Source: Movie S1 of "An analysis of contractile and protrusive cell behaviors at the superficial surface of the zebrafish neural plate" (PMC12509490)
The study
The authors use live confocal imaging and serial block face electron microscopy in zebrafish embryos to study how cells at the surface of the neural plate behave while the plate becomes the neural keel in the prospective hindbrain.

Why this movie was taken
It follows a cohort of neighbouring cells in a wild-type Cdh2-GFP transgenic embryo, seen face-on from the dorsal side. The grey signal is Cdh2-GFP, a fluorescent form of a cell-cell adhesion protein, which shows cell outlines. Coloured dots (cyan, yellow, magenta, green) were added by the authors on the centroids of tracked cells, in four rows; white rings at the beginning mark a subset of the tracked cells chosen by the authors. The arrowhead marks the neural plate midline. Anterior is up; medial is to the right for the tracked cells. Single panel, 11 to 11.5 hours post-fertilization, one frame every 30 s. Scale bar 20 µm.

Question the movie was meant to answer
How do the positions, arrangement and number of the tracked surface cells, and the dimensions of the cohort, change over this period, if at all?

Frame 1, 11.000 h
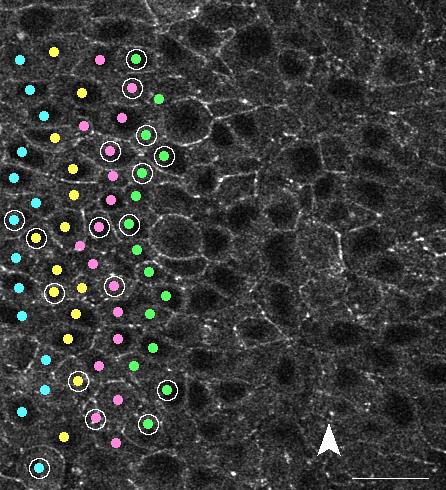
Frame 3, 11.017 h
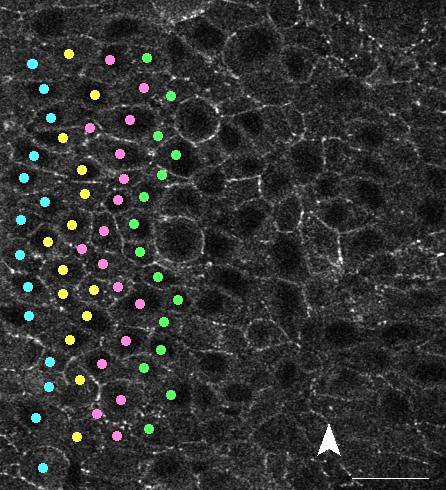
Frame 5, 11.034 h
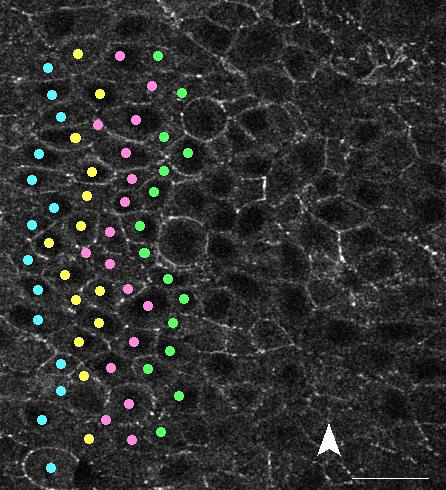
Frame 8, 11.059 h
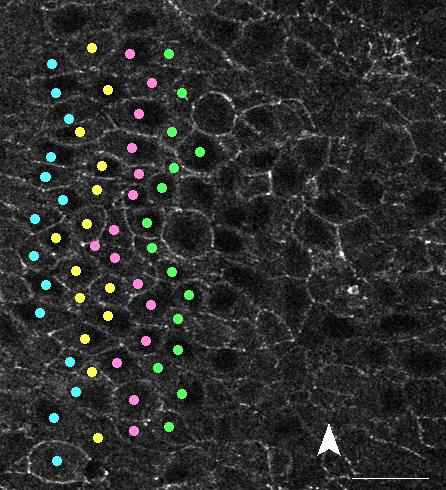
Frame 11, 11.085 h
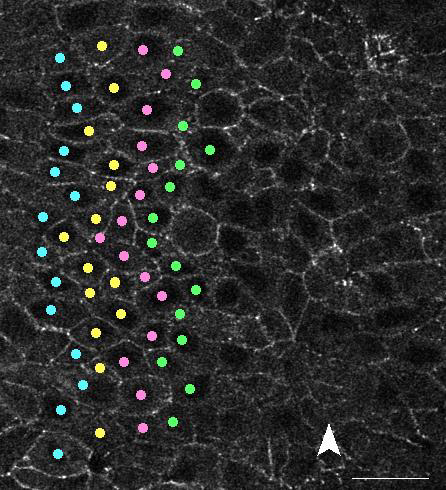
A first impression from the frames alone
Surface subtraction alone may account for the cohort's area loss, with survivors not shrinking on average. Frames and earlier measurements: length falls about 12% (108 to 95 µm) and mean outer-row separation about 20% (31 to 25 µm), so the footprint falls by roughly 30%, while cell number falls 38% (60 to 37). Inference: mean footprint per remaining cell is unchanged or slightly larger. That argues for an all-or-none pattern, in which some cells collapse while neighbours hold or take over area, rather than graded constriction of every cell. The footprint comes from centroids and is rough.

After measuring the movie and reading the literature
Remaining neural plate cells keep their average size
In one zebrafish embryo, a tracked patch of neural plate lost over a quarter of its area in about 25 minutes, roughly the area first held by the cells that dropped out, while the 37 remaining cells kept the same average size because some shrank and others grew.

Neural plate cells here move toward the midline, and some leave the surface. Do those departures alone explain the patch's loss of area?

First, what failed or is missing. Lateral growth of remaining cells did not repeat in surface movie S2: persisting cells shrank near the midline and beyond 20 µm, with no trend by distance. Whether neighbours take over vacated area, and any cause, is untested. Everything below is one cohort in one embryo.

The observation holds. Dots fall from 60 to 37. The authors outlined this very cohort in Fig. 1B,C. Registered to the movie, the outlines give a 29% footprint loss while cells fall from 58 to 37, so area per cell rises about 11%. Segmenting the 37 survivors gives 85 to 92 µm², change +6, interval -10 to +22. Leavers were not detectably smaller and held 34-38% of the initial area. Neither refuting condition was met in this movie.

The interpretation holds in part. A flat mean is not a set of inert cells: 9 of 37 shrank and 15 of 37 grew by more than a fifth. In the row nearest the midline 3 of 8 shrank and none grew; elsewhere 6 of 29 shrank and 15 grew. The contrast has p=0.017, or 0.06 without two doubtful cells. It does not follow midline distance and vanishes in a geometric split. So a medial-shrink, lateral-grow balance is the leading reading, at only about 55%. Strict all-or-none behaviour is not supported.

The other movies disagree with a flat mean. Persisting cells lost 16-23% of area in S2 and 10-14% in S7, although an S2 run with leaking borders gave +4%. S1 is a single plane with nuclei visible, so its profiles may not be the true surface. Six of 23 lost tracks are unringed, and at least one ends without collapse, so 38% overstates internalisation; 17 of 60 ringed is near the paper's 30%.

The source plots area against internalisation (Fig. 1I,J); its averages, 17% and 30%, already imply more area per remaining cell. It classes half of surface cells as shrinking while oscillating, which Figs 4 and 6 display. The nearest paper, from the same group, reports medial profiles halving, lateral ones constant, cell by cell. What is left as new is an explicit budget for one cohort: a consistency check, not a new behaviour.

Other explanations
1. Heterogeneous shrinking and growing with no midline pattern (about 25%). For: no distance correlation in S1 or S2; geometric split flat. Against: green-row contrast; 2019 zonal result.
2. Strict all-or-none exit, neighbours otherwise unchanged (about 5%). For: flat mean. Against: 24 of 37 survivors change >20%; persisting cells shrink in S2; authors class 50% of surface cells as oscillating while shrinking.
3. Graded constriction of nearly every cell (about 5%). For: net shrinkage of persisting cells in S2 and S7. Against: only 9 of 37 survivors shrink >20% in S1.
4. Focal-plane effect as the main cause (about 10%; some contribution likely). For: single confocal plane, dark nuclei visible, brightness falling from 51 to 32, and S2, at the true surface, shows shrinkage where S1 does not. Against: the authors use the same plane and outlines at both ends. Untested.
5. Cohort trimming or track loss: real for at least 1 of 23 lost tracks, possible for up to 6; it does not change the separately segmented survivor mean.
6. Small cells leaving first and raising the mean: leavers were not detectably smaller (p=0.33).

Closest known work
PMC6372647 (opened), same group, tissue and stage: over 60 min the mean dorsal profile of medial cells falls about 50%, that of lateral cells stays constant, and constriction is cell by cell, small profiles surrounded by large. Same: individual, heterogeneous shrinkage with a held lateral mean. Differs: fixed zones, not a tracked cohort; no split of area loss into leavers and survivors in the passages read.
PMC10733383 (opened), Xenopus: constricted cells interspersed with expanded ones; in ectoderm constriction comes with neighbour expansion. Differs: species, no exit from the surface.
PMC10659374 (opened), zebrafish: midline apical constriction; no cohort budget in the passages read.
PMC12509490 (source, opened).
Left as new: only the explicit area budget for one tracked cohort.

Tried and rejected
Aligning leavers' areas to exit showed no clean course (median about 43 to 34 µm² only in the last minute or so); tiny cells segment poorly, so how gradual exits are is unresolved. The same call gave interior survivors at 70-81 µm² through time with changing membership; only 5 cells could be followed at both ends. The first S2/S7 run was set aside because borders leaked and S7's scale bar was missed; its S2 ratio (1.04) is reported above. My first report called S2 support for a midline zone effect; splitting S2 by distance did not bear that out. In S7 the distance trend appears in reverse tracking (rho 0.31, p=0.001) but not forward (0.13, p=0.17), so it is not relied on. Track 34's 4-fold growth is probably a boundary leak; cell 46's dot and the published outline disagree at the end.

